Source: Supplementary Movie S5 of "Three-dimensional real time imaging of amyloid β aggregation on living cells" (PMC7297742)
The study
The authors add amyloid β42 (Aβ42), a peptide linked to Alzheimer's disease, to cultured rat PC12 cells (neuron-like, treated with nerve growth factor) and film the peptide and the cells live.

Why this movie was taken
It follows cell shape and Aβ42 together in three dimensions. The cell was transiently transfected with EGFP (green), which shows its shape; untransfected cells would not appear in green. The medium contains 16 µM unlabelled Aβ42 and 30 nM QDAβ, a red quantum dot carrying Aβ40 that is incorporated into Aβ42 aggregates, so concentrated red signal reports aggregated Aβ42. One panel: a 3D reconstruction of confocal z-stacks (1 µm steps), one stack every 15 min, at 37 °C. The printed clock (h:min:s) runs from 0:00:00 to 24:44:57. The box axes are marked in µm, to about 60 µm in x and y and 36 µm in z.

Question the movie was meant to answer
Where and when does Aβ42 signal appear relative to the cell, and how does this relate to the cell's shape and movements?

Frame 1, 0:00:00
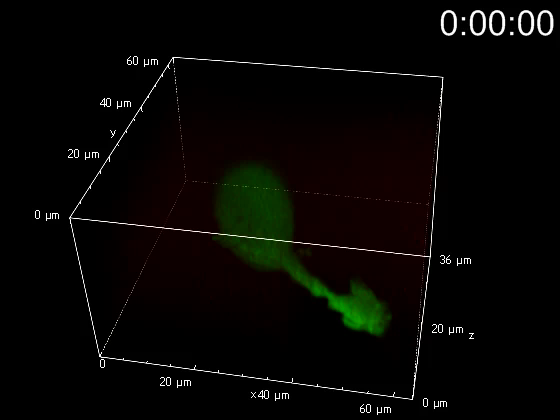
This PC12 cell has taken on a neuron-like form: an elongated soma sends out one thick neurite, about 27 µm long, which widens into a lobed, irregular ending that is probably a growth cone. A top-view projection of the same stacks adds a short stub at the opposite pole and small ruffles on the soma, so the cell is unequally bipolar rather than strictly single-ended. In PC12 cells generally, NGF acts through TrkA to drive this differentiation. Microtubules support and supply the neurite, while actin turnover and adhesion let its tip spread, retract and explore the substrate. EGFP fills the soma, neurite and tip without a break, so the cell appears intact; the stronger tip signal need not mean more protein there, since imaging depth and rendering also affect brightness.

The second part of the system is the peptide bathing the cell. From other work, Aβ42 monomers pass through a slow nucleation phase, then add to fibril ends and form new nuclei on fibril surfaces; cell membranes can bind the peptide and may concentrate it. QDAβ reports this once it is incorporated into aggregates. Here it gives only a faint, diffuse haze, with no deposit on the soma, neurite or tip, which fits peptide that is still mostly dispersed, although oligomers too small to resolve could be present. The experiment now asks whether aggregates gather on particular parts of the cell, and whether changes in its shape or motility precede or follow them.

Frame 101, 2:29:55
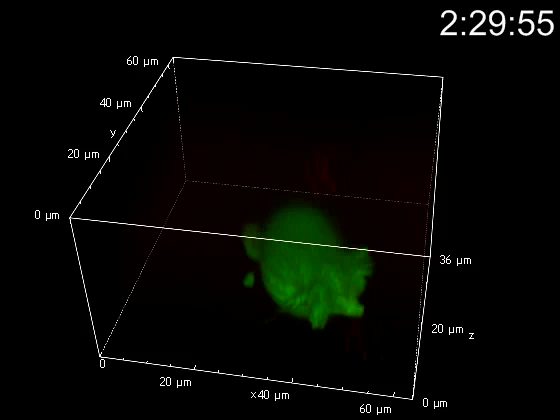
The PC12 cell is actively remodelling and replaces its long neurite by moving its body forward. The neurite first reaches further out with a splayed tip, then by 0:45 its growth cone has collapsed into a narrow, club-like ending. It re-extends as a smooth spindle, thickens with a splayed tip at 1:45, shortens to a bulb by 2:00 and is gone by 2:30. In that last half hour the soma moves about 12 µm, so its front now reaches the former bulb and a bulbous tail trails behind. Probably actomyosin pulls the soma toward an adhesion held near the tip. Short-lived ruffles move around the soma before gathering on its leading side, suggesting live actin-driven motility. A small separate EGFP-positive piece beside the tail may be shed membrane.

QDAβ shows faint patches several micrometres away, beyond the front and behind the cell. In a top view of the same stacks, fine QDAβ puncta also appear within the cell outline from about 0:45–1:00, first in the neurite tip and at the trailing end of the soma, where the opaque EGFP surface hides them in this view. That fits early uptake; in other live cells Aβ is taken up quickly by endocytosis and retained in lysosomes (PMC4067742). Tip collapse begins before these puncta are distinct, so ordinary motility could explain it, as could unresolved oligomers.

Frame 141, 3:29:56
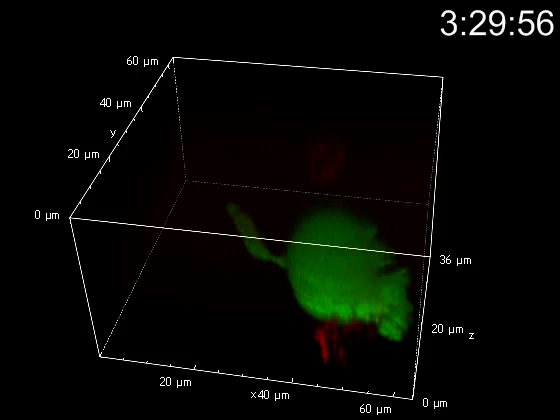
The PC12 cell keeps migrating by renewing its leading protrusions, and aggregated peptide now becomes distinct in two places: on or in the cell, and in patches beyond it. Its front puts out a thin finger, draws back by 3:00, fans into several fingers at 3:15, then widens into a ruffled lobe. The soma advances about 7 µm overall, most in the last step, when the tail is drawn out onto a thin strand. Its tip also reaches about 6 µm further back, so the tail extends as well as being stretched. The separate rear piece disappears, either reabsorbed or lost.

The QDAβ patch that seems to lie under the front is really about 7 µm ahead of the soma at the edge of the imaged volume, as a top view of the same stacks shows; a second patch lies at the far edge. These may coat untransfected neighbours. The fingers come within a few micrometres of the front patch at 3:15. Within the cell outline, QDAβ puncta have become stronger and now favour the leading end. They could be vesicles gathered ahead of the nucleus or aggregates on the membrane where protrusions form. Protrusion was under way before either signal was distinct, so deposits did not start it.

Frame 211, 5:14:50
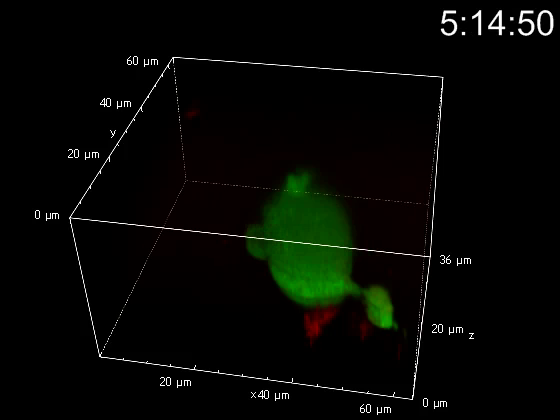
The PC12 cell reverses its polarity and pulls back about 10 µm from its former front. It first keeps probing there: the leading lobe shrinks, ruffles fan over the soma, and by 4:15 a broad protrusion reaches far forward, only to withdraw within 15 minutes. By 4:45 a fingered lamella spreads along the old tail, and the front thins to a fibre with small EGFP-positive fragments. By 5:15 the soma has moved rearward, the tail is a short bulge, and a bulb on a thin stalk remains in front. Actin assembly and contraction have probably switched ends, making the tail less a passive remnant than a foothold for the return.

The QDAβ deposit consolidates into a compact patch, strongest through 4:45. From above it lies beside the cell, roughly 5–10 µm from the soma at the edge of the volume, and moves by only a couple of micrometres while the soma moves much further, so it is not carried by this cell. Weaker signal lies nearer the bulb, so aggregates might hold it, but ordinary adhesion could too. Puncta within the cell outline continue to increase and stay concentrated toward the old front even as the cell retreats. Protrusion and reversal therefore continue with a growing peptide load; whether the load influences the reversal is untested.

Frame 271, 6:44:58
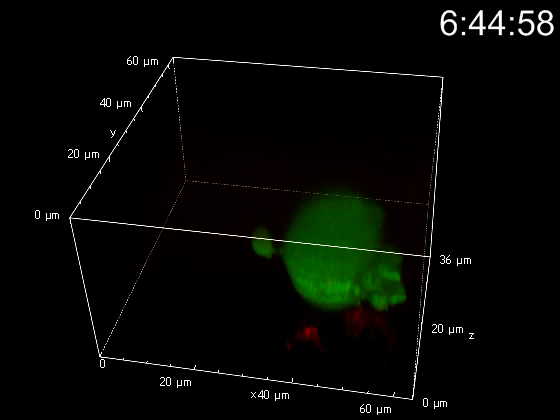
The PC12 cell switches direction again, moving back toward its earlier front in a near mirror image of the last reversal. By 5:30 ruffles arise where the stalk meets the soma, and by 5:45 they spread along it. By 6:00 a broad fan has formed beside the stalk; in this view it swallows the bulb, but from above a thin, beaded stalk and bulb persist to 6:45. The fan keeps changing its ruffles and fingers, and the soma follows by about 6 µm in small steps. The rear bulge hardly moves but is drawn out onto a thin stalk, so it is probably still adherent. Each abandoned end may therefore serve as a foothold where actin assembly can restart.

The QDAβ deposit spreads until about 6:15, then drops sharply. From above it occupies the edge of the volume ahead of the cell, 4 µm from the soma and within about 2 µm of the protrusions at its largest, so the cell approaches it but does not move over it. So sudden a loss fits movement out of the imaged slice better than dissolution. Within the cell outline QDAβ puncta are now plentiful, including in the tail bulb, probably as endocytosed or tightly bound peptide. The cell nevertheless renews its front, so this load does not immobilise it.

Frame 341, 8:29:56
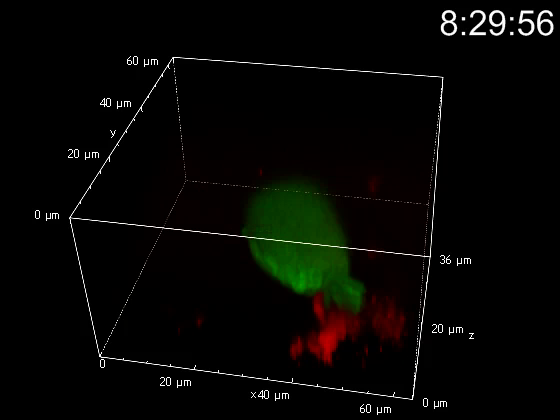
The PC12 cell stays motile through another round of probing and retreat, while aggregated Aβ42 persists in front of it. The soma first slips back by 7:00, and fingers at 7:15 give way by 7:30 to a large lobed ending on a thin neck. That ending draws in by 7:45, a broad lamella replaces it as the soma advances by 8:00, and between 8:15 and 8:30 the soma jumps about 11 µm rearward, leaving a short front lobe. The rear bulb, stretched on a stalk at 8:00, is no longer separate, so it probably served as the foothold for this pull.

The QDAβ deposit returns by 7:00 where it had faded, which fits material moving in and out of the imaged slice at its edge. From above, front protrusions come within about 1 µm of it at 7:00, so contact is possible, but by 8:30 the front lobe is about 6 µm away although the two overlap in this view. The deposit stays when the soma leaves. Puncta within the cell strengthen further and crowd the half facing the front by 8:30, sparing a clear round area that is probably the nucleus. That void suggests much of the peptide is inside vesicles rather than coating the top, though autofluorescent organelles cannot be excluded. Faint specks elsewhere suggest aggregation does not require this cell.

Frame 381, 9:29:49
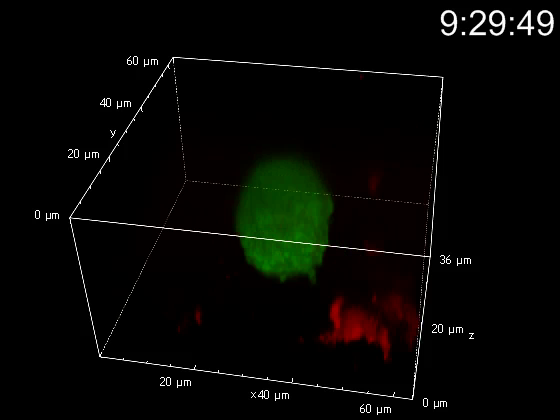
The PC12 cell lets go of its front and rounds up. Its front lobe first splays toward the deposit at 8:45 and folds into ruffled flaps by 9:00. These shrink to a thin flap on the soma's flank by 9:15, and by 9:30 only small spikes remain. The soma moves about 4 µm rearward while its footprint contracts and its body stands taller, so it is both retreating and rounding. Probably front adhesions release and cortical actomyosin contraction rounds the body, which takes up the withdrawn membrane.

The gap between the soma and the external QDAβ deposit widens from about 13 to 20 µm, mostly because the cell withdraws. The deposit persists without the cell's contact and shifts about 6 µm along the edge of the volume while distant specks stay put, so it may ride on an untransfected, unseen neighbour. None of that bright deposit visibly leaves with the soma, but the cell does take its own load along: a top view of the same stacks shows dense QDAβ puncta within the outline, still concentrated on the side that faced the front and sparing the probable nucleus. Rounding thus follows hours of peptide accumulation in this cell, which makes an effect possible without showing one; the withdrawal also resembles earlier ones.

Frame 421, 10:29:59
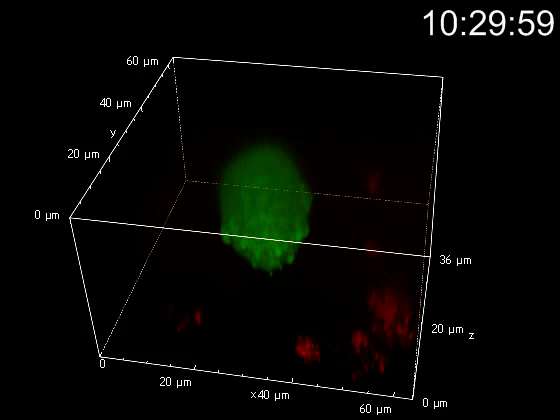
The rounded PC12 cell has not gone quiet: it sends out more probes, then withdraws them. After a smoother phase at 9:45, a small bud and a short finger appear by 10:00. By 10:15 a ruffled lobe extends from the underside toward the former front, and by 10:30 only short spikes remain, with the soma about 6 µm further away than at 9:30. Actin assembly probably still starts locally, but the lobe fails to gain lasting adhesion before contraction recovers it. QDAβ puncta within the cell outline continue to increase from above, so peptide load and protrusive activity coexist.

The external QDAβ deposit forms an arch over a dark hollow through 10:00, breaks up by 10:15 and lies in separate patches by 10:30, while distant specks stay put. This strengthens the idea that aggregates coat an unseen, moving neighbour, though loose clumps coming apart remain possible. The deposit lies roughly 20 µm from the soma, at the volume's edge, and the lobe spans only a small part of that distance, so this cell probably did not pull it apart.

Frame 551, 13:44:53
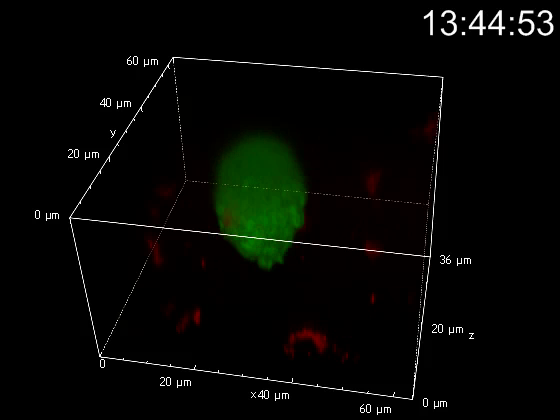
The PC12 cell settles into a rounded, nearly stationary state, but it can still protrude strongly. It alternates between two surface modes: knobbly, bleb-like lobes around 11:30, 12:00 and 13:00, and smoother phases with a single large protrusion. The clearest comes at 11:45, when a broad fan with long fingers spreads about 10 µm toward the former front, then vanishes within 15 minutes; a smaller flap follows at 13:30 and is withdrawn by 13:45. Actin assembly therefore remains able to build a lamella with filopodia, but the new front does not hold and the soma does not follow, probably because adhesion is too weak. Switching between blebs and fan suggests changing balance between cortical contraction and actin-driven spreading. EGFP remains inside, so there is no sign of rupture.

Aggregated Aβ42 keeps rearranging at a distance. The QDAβ patches at the volume's edge shift, fade and by 13:45 leave mainly a small arch around a dark hollow, while distant specks hold still, again fitting unseen, moving neighbours. Even at 11:45 the fan falls well short of them. On this cell, weak QDAβ now reaches the visible surface by 13:45. Seen from above, the internal-looking puncta are much older, and a small patch has also clung to the soma's rear edge since about 11:00, hidden here behind the body. Rounding came before this patch.

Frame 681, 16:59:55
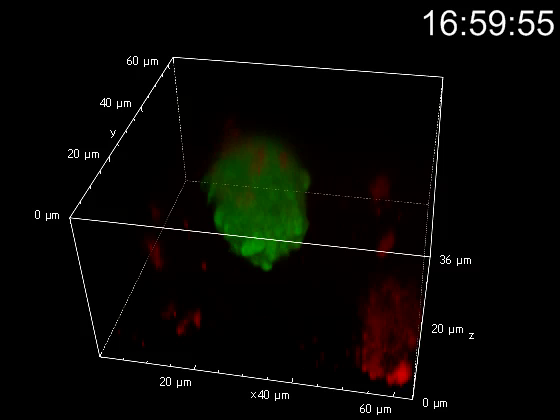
The PC12 cell stays rounded and nearly in place while its own load of aggregated Aβ42 keeps rising and moving around within its outline. On the visible surface the weak QDAβ patch gives way to several, low down until 14:45, around the middle by 15:15 and mostly near the top by 17:00, where faint signal also reaches past the outline. From above, the dense puncta shift from the rear half at 14:00 to the former front half by 15:30–16:00. Vesicle transport, rotation of the rounded cell, cortical flow and fresh binding could all contribute. The cell still probes: side flaps appear at 14:00 and 15:30, a tapered protrusion at 14:45 and a small flap at 16:15, each gone within 15–45 minutes. Aggregates have therefore not stopped its actin-driven activity.

At 15:15 a speckled body at least 20 µm long stands on one side of the cell, about 15 µm from it, and is almost gone by 15:30. It looks like a whole untransfected cell or cell remnant loaded with QDAβ puncta, and strengthens the case for coated neighbours. The tall column that follows stands at a different place, the front corner, so it is probably another body. The front deposit fills in, opens into a ring at 15:45, compacts and is nearly gone by 17:00; it stays more than 20 µm from this cell, which never visibly touches it.

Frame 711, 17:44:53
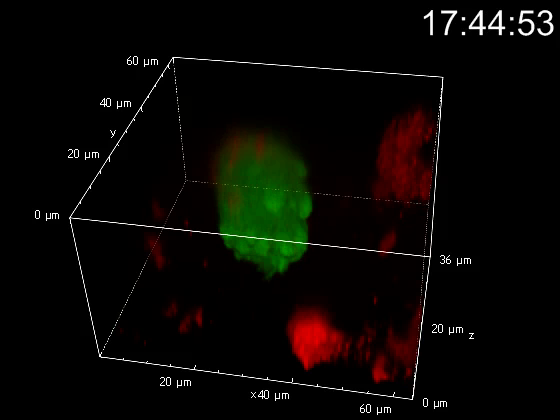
Aggregated Aβ42 is being redistributed quickly around the PC12 cell, probably carried by unseen neighbours rather than growing in place. The QDAβ column at the front corner shrinks by 17:30, while a second cell-sized body enters at the opposite, rear corner; from above it is full of bright puncta like those inside the EGFP cell, so it is probably an untransfected cell that has also taken up peptide. By 17:45 a dense mass appears at the front edge of the volume, trailing speckled signal back toward the column. It looks close under the soma in this view, but from above it lies about 22 µm away. Its abrupt arrival fits a coated process, cell or fragment crossing into the imaged slice; very fast local aggregation is less likely.

The EGFP cell stays rounded and in place. Its underside smooths at 17:15, then rounded lobes form on its flank at 17:30 and enlarge as the underside tapers. At this distance, renewed blebbing or ruffling is unlikely to be a response to the mass. QDAβ persists over the upper soma, and a thin wedge now begins to spread outside its flank from 17:30, seen best from above. That is the first clear growth of material against the cell's edge, though it could be attached to the cell or to the substrate beside it.

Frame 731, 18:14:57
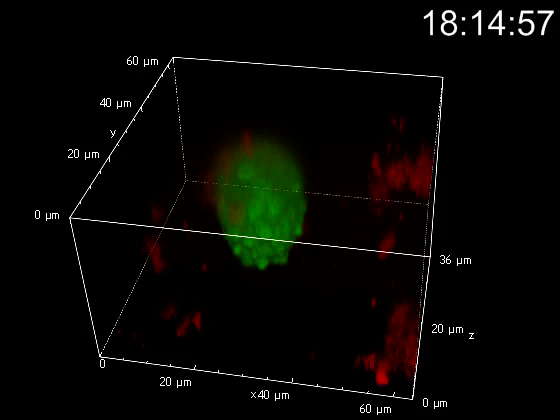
The dense body of aggregated Aβ42 proves to be a passing visitor. By 18:00 it has pulled its tapered edge in and looks like a compact ball separated from its speckled trail; from above it is cut by the front face of the volume, so only part of a larger object may be visible. By 18:15 it is gone, while distant specks stay put. Fibrils would hardly dissolve that fast, so it probably moved out of the imaged slice as a coated process, a small rounded cell or a loose clump. The body at the rear corner also shrinks to irregular patches, consistent with a moving neighbour.

The EGFP cell, more than 20 µm away, reacts to none of this visibly. By 18:00 it reabsorbs its flank lobes and tapered underside and becomes rounder, then small knobs reappear underneath by 18:15, so cortical remodelling continues. QDAβ at its top persists, while the wedge outside its flank enlarges, nearly doubling in area from above between 17:45 and 18:15. Nothing is seen passing from the ball to the cell, so this local gain probably comes from peptide or small aggregates already nearby.

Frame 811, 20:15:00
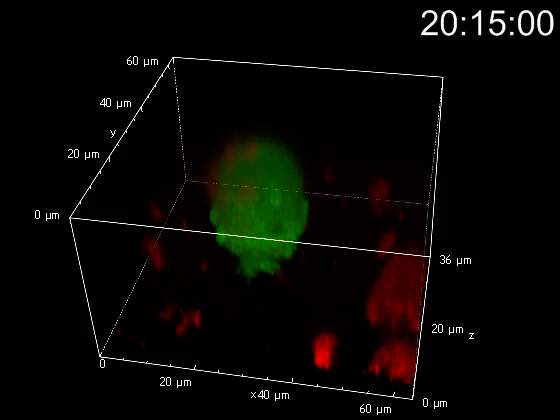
Aggregated Aβ42 again shifts with what is probably a coated, untransfected neighbour, while the EGFP cell keeps probing. Dense QDAβ brightens at the neighbour's base by 18:30. By 18:45 a compact mass stands a few micrometres from it along the front edge of the volume, more than 20 µm from the EGFP soma. At 19:15 the mass thins into an arc facing the coated body across a dark hollow, then compacts and stays nearly in place to 20:15. The ring suggests aggregates at the edge of a spread process; a returning clump cut by the volume's face remains possible.

The EGFP soma stays put but is far from inert. At 19:00 it pushes a ruffled flap several micrometres out from one flank and a small peak from its top, both withdrawn by 19:15. A small pointed process follows by 19:45 and a short, fingered flap from the underside by 20:15. Local actin assembly can therefore start at several sites after hours of rounding, without winning lasting adhesion. QDAβ persists over its top and in the patches hugging its flank, with little net change over these two hours; this load has not stopped protrusion.

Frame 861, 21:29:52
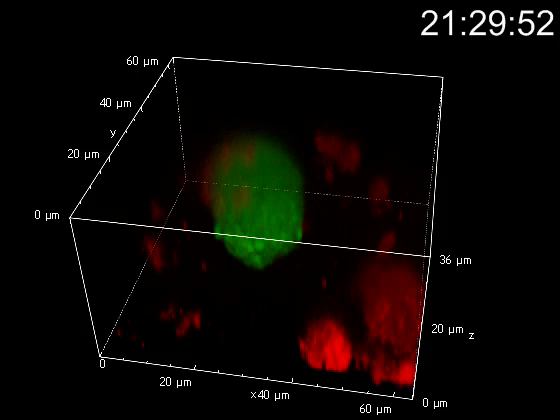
The dense aggregated Aβ42 at the front edge of the volume now waxes and wanes roughly together with the coated body at the front corner, which suggests both belong to one moving, untransfected cell or lie side by side at the same edge. The QDAβ mass swells to a ball by 20:30, thins to a streak at 21:00 and is larger again at 21:30, while the coated body shrinks after 20:30, nearly leaves the volume and returns. Distant specks hold steady, so general dimming is unlikely. Growth and dissolution of fibrils would hardly reverse this quickly; a coated process or cell margin moving across the face of the imaged volume fits better. Both stay about 25–30 µm from the EGFP soma.

The EGFP cell withdraws its fingered flap by 20:30 and reshapes its underside from broad, knobbly lobes into a smoother cone, so cortical remodelling continues without spreading. A faint QDAβ haze crosses its underside in this view only at 21:00; from above no new signal reaches the soma then, so it probably lies nearer the viewer. Peptide on its top and flank persists, with a modest gain at the flank by 21:30. A new patch appears beyond the soma by 21:15, about 12 µm from it, perhaps carried by another unseen cell.

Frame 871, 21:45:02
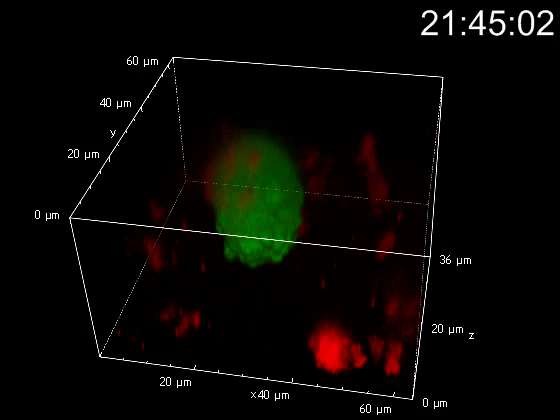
The coated neighbour again pulls out of the volume, but this time it leaves the dense aggregated Aβ42 behind. The large QDAβ body breaks down to a few patches near its base within 15 minutes, while the nearby ball stays bright, shifts a couple of micrometres toward it and gains a small side lobe. That weakens my 21:30 idea that the two wax and wane together as one cell: the ball may be a separate coated cell or fragment, or a piece the neighbour has shed, although a still-tethered process drawn toward a retreating body would also move this way.

The EGFP soma holds its place, but its smooth, conical underside becomes a blunt one covered in small lobes, so cortical ruffling or blebbing continues without spreading. QDAβ persists on its top and flank without clear gain. Beyond the soma, the recent patch fades as an elongated streak forms farther off, fitting mobile coated material rather than a fixed deposit.

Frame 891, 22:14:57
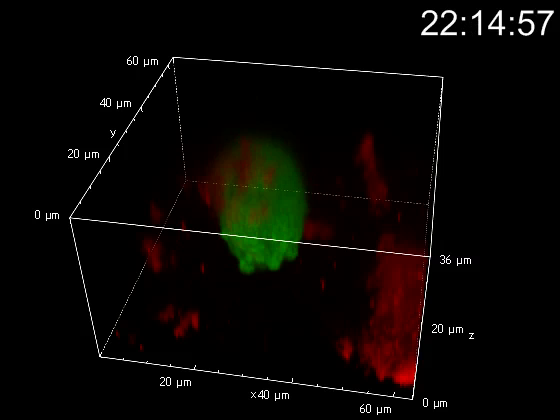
The coated neighbour moves back into the volume, and the dense ball of aggregated Aβ42 largely disappears as it does so. By 22:00 a column of QDAβ rises again at the volume's edge, while the ball loses its side lobe, tightens into a compact body and drifts slightly toward it. By 22:15 the column has broadened into a cell-sized body with a dense base, and only a small patch remains on the ball's near side. The neighbour has probably drawn the ball in, either by retracting a tethered process or by collecting shed material, although the ball could have left the imaged slice separately. This revives the link to the neighbour that I weakened at 21:45, but not their waxing and waning together, since here they change in opposite directions.

The EGFP cell stays rounded and in place, more than 20 µm from this body. Its finely lobed underside tapers, then bears a few blunt knobs, so cortical activity continues. QDAβ around it now clearly increases: signal along one flank nearly doubles in this view, and a new patch appears against the other flank, where from above it lies at the soma's rim. Aggregates are therefore collecting on opposite sides of a cell that remains active, attached either to its surface or to the substrate just beside it.

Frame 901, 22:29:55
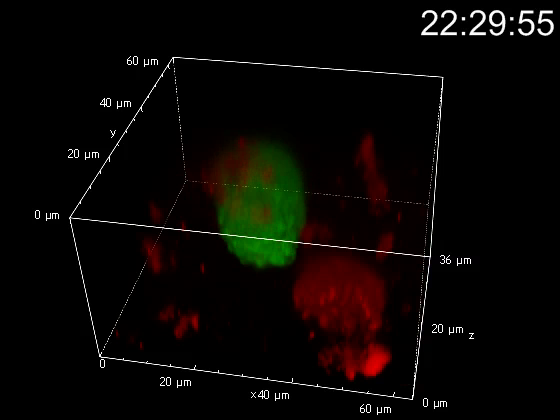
The coated neighbour now moves fully into the view and shows itself as a rounded, cell-sized body, the clearest evidence yet that much of the aggregated Aβ42 here sits on an untransfected cell. Within 15 minutes its near edge shifts about 9 µm along the front of the volume, and it becomes a dome roughly 18 µm across, about as wide as the EGFP soma. QDAβ is faint over the dome, speckled lower down and densest in a clump at the base, which moves inward with it and so is probably attached. Cortical flow may sweep bound aggregates to that pole, though the cell could simply have picked up a clump there. A heavy load evidently does not prevent movement, although passive drift is possible.

The EGFP cell stays in place and reabsorbs its knobs into a smoother, blunt underside. Only sparse QDAβ patches show on its opaque surface, but from above it is also heavily loaded, with dense puncta filling one side of its outline and patches at its rim; the two cells differ more in where the peptide sits than in whether they have it. They seem nearly to meet in this view, yet from above about 17 µm separates them, so they are not in contact.

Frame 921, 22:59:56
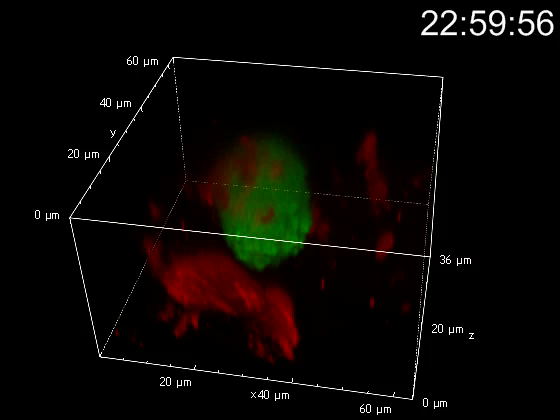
The coated neighbour appears to move along the front of the volume past the PC12 cell, carrying its aggregated Aβ42 along. By 22:45 it contracts from a faint dome into a smaller, more densely QDAβ-labelled body; its basal clump is no longer separate, so it was probably drawn in, though it may have detached. By 23:00 its old site is empty, and a coated body at least 25 µm long extends across the front, with a broad end on the far side and a tapered foot trailing. It seems to arch beneath the EGFP soma, but from above it lies beside it, about 13 µm away and cut by the volume's face. QDAβ streaks along its length suggest that stretching or cortical flow aligns surface aggregates. A spreading, migrating cell would fit, but this jump is very fast, so passive drift or a second coated cell entering is also possible.

The EGFP soma barely moves: its underside flattens, then becomes a rounded taper as cortical remodelling continues. Its central QDAβ patch looks slightly sharper and the patches at both flanks persist. With this gap between the bodies, transfer from the neighbour is unlikely.

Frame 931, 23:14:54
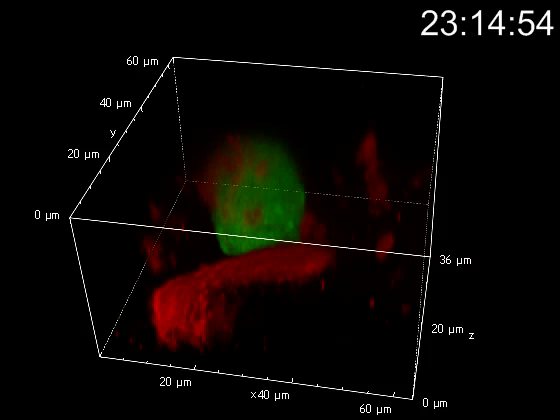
The coated body stays in front of the PC12 cell and changes shape within 15 minutes. Its tapered foot on the near side is gone. Its densest QDAβ now fills a thick, blunt end that reaches down on the opposite side, and a smooth arm runs back across the front of the EGFP soma. From above, the visible part is nearly 30 µm wide with a smoothly curved margin, cut off by the face of the volume, so this is probably the edge of a larger coated cell of which only a slice is imaged. A living cell that retracts one side, extends another and carries its surface aggregates along would look like this; rotation or drift of a large coated body through the slice is also possible.

The EGFP soma shifts by about a micrometre. Its lower part seems to end in a smooth, slanted face parallel to the arm, but from above the soma keeps a complete rounded outline with small lobes and lies about 17 µm from the neighbour. The arm is therefore simply hiding the underside, and nothing shows the two cells pressing together. The central QDAβ patch turns more diffuse, while the patches at its flanks persist, so this pass brings no evident local gain.

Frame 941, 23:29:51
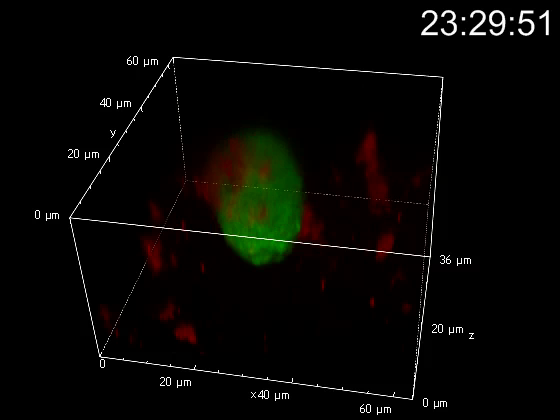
The coated neighbour leaves the imaged volume within 15 minutes, taking its aggregated Aβ42 with it. Only small QDAβ patches remain near the far edge, and distant specks hold steady, so neither general dimming nor fibril dissolution is a likely cause. Since only a slice of this body was inside the volume, a shift of around 10 µm out through the front face would be enough to remove it, whether by crawling or by detachment and drift.

The EGFP soma stays in place, and its finely lobed, rounded underside comes back into view where the arm had crossed in front of it. The change is uncovering rather than recovery from pressure, because the two cells were well apart. Cortical cycling continues at the same modest level. QDAβ at the soma's flanks and rim remains and rises slightly, with no jump when the neighbour departs, so the material around this cell is largely its own local deposit rather than something left by the visitor.

